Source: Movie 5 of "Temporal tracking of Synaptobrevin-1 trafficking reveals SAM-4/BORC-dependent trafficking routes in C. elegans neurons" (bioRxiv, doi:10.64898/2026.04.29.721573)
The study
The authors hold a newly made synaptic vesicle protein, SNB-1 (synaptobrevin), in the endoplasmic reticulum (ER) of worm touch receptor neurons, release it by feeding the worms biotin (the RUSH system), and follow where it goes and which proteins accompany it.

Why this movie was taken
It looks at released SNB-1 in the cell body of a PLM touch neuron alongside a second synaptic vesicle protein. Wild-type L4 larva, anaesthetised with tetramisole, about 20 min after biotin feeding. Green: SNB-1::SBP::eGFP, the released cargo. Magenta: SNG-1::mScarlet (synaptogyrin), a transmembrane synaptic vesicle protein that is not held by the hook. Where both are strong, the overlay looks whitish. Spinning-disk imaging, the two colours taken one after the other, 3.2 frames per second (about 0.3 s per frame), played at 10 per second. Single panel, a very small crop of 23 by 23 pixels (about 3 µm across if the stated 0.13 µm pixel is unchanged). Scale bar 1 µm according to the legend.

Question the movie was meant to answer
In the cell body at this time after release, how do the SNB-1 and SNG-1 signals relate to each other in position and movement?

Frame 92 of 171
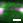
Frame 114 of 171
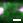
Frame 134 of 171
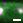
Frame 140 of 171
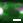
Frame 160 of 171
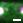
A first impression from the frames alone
A small, fast, SNG-1-dominated carrier runs back toward the parent. Seen (notes, with faint traces in frame 117): a dim spot leaves the second compartment's tail and crosses about 1.6 µm in about 1.6 s, opposite to the first carrier and several times faster, with little SNB-1. Established: about 1 µm/s is within the range of microtubule motors. Inference: exchange between the compartments may be two-way and selective, with SNB-1 left behind while SNG-1 returns. A resident SNG-1 vesicle that never met released SNB-1 would look the same. SNB-1 could also be hidden by the haze.

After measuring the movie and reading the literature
One fast synaptogyrin carrier runs back across soma
In one worm neuron's cell body, one small spot rich in the synaptic vesicle protein synaptogyrin crosses about 1.6 µm in about 1.6 s, opposite to an earlier carrier and with proportionally less newly released synaptobrevin; this fits known mixed vesicle traffic, and selective return is untested.

The tests that would settle the mechanism cannot be run on these files: there is no second SNG-1 cell-body movie, no carrier marker, no motor mutant, and the ends of the track lie beside saturated compartments. What follows concerns one event in one cell.

The run is real. A magenta spot is present in all six frames 115-120 and not just before or after. It covers about 1.6 µm in 1.56 s, moving, pausing and moving again. All four mid-gap frames are brighter than the same region in 89 event-free frames. A systematic search of frames 61-171 finds this run and no other in either colour. The first carrier moved the other way at about 0.2 µm/s.

The colour claim holds in a narrower form. Colour is stored coarsely, so I injected spots of known composition and re-encoded them; pure magenta then reads as if it held green at 0.25. The real spot reads 0.21 over frames 116-119, a value none of 23 injections reaches at a true ratio of 0.4 or more; the large carrier reads 0.64. Against this, green coincides with the spot during the pause, and the frame-119 green peak alone would fit ratios of 0.2-0.6. The carrier is poorer in SNB-1 than the large one, not shown to lack it.

Selective return with SNB-1 left behind is untested. A resident SNG-1 carrier passing through would look identical, and is the ordinary expectation (inference). In the axon about 17% of released SNB-1 carriers hold SNG-1 at 20 min. The nearest paper that I opened, PMC11081264, reports heterogeneous carriers in the same neuron, with SNG-1 on nearly all CTNS-1 compartments, which move mostly retrogradely. In the neurite (Movie 10), SNB-1 is not above chance in 4 of 7 inbound SNG-1 runs, but is in 3 of 7; outbound it is found in 29 of 34. So SNG-1-rich inbound runs occur, and inbound runs are not generally free of SNB-1.

The paper shows only the outbound carrier (Fig 1D) and counts only SNB-1-positive carriers. What is new is one somatic example of known heterogeneity.

Side note: the files for Movie 10 (wild type) and Movie 16 (sam-4) decode to identical pixels. This is probably a mis-upload, and the authors should be told.

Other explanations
1) Selective return from the second compartment with SNB-1 left behind (first reader): about 8%. For: the spot appears at that compartment's tail and disappears at the parent. Against: no separation of SNB-1 from SNG-1 is seen; budding and fusion fall on saturated pixels; n = 1.
2) A carrier that does hold new SNB-1, at a modest ratio hidden by haze and compression: about 15%. For: coincident green in 118-119 and the frame-119 peak, which alone fits 0.2-0.6. Against: whole-track value reached by 0 of 23 injections at 0.4 or more, about 1 of 23 at 0.2.
3) SNB-1 at the large carrier's ratio, displaced by sequential capture: about 2%. The half-frame-lag model and the search ±3 px along the track stay low.
4) Noise, splice or compression artefact: about 1%. 4 of 4 mid-gap frames exceed 89 event-free frames, and the run exceeds the shuffled null.
5) A thin tubule flicking across: about 4%. A faint trailing tail is present, but the spot is separate.

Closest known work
Nearest: PMC11081264 (opened, passages read). Same neuron and lab: SV proteins travel in heterogeneous carriers, nearly all CTNS-1 compartments carry SNG-1, and these move mostly retrogradely. Differs: steady state and neurite. What is left as new is one example of an SNG-1-rich run inside the soma 20 min after SNB-1 release. PMC5716593 (opened, passages read): RAB-3 and SNB-1 share about 39% of mobile carriers; incomplete co-transport is the same, the protein pair and place differ. Not opened (abstracts only): PMC9894587, RUSH of synaptobrevin 2 and synaptotagmin 1 from mammalian somata, no SNG-1; PMC7478246, SV precursors and lysosomes in mammalian axons.

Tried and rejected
Noise or splice. Raw green at face value (compression alone gives a ratio of about 0.25). Colour lag. Local green-magenta correlation (event-free frames already give 0.51±0.25, so uninformative). My first Movie 10 test on hand-picked tracks was weak: one track that looked double-positive scored only zG 0.92, near the random mean of 0.82, and 2 of 3 inbound tracks were not below background; I replaced it with the whole-movie search, whose positive control works (29 of 34 outbound SNG-1 runs detected in SNB-1). Movie 16 as mutant control (identical to Movie 10). Searches gave no report of somatic SNG-1 return runs.

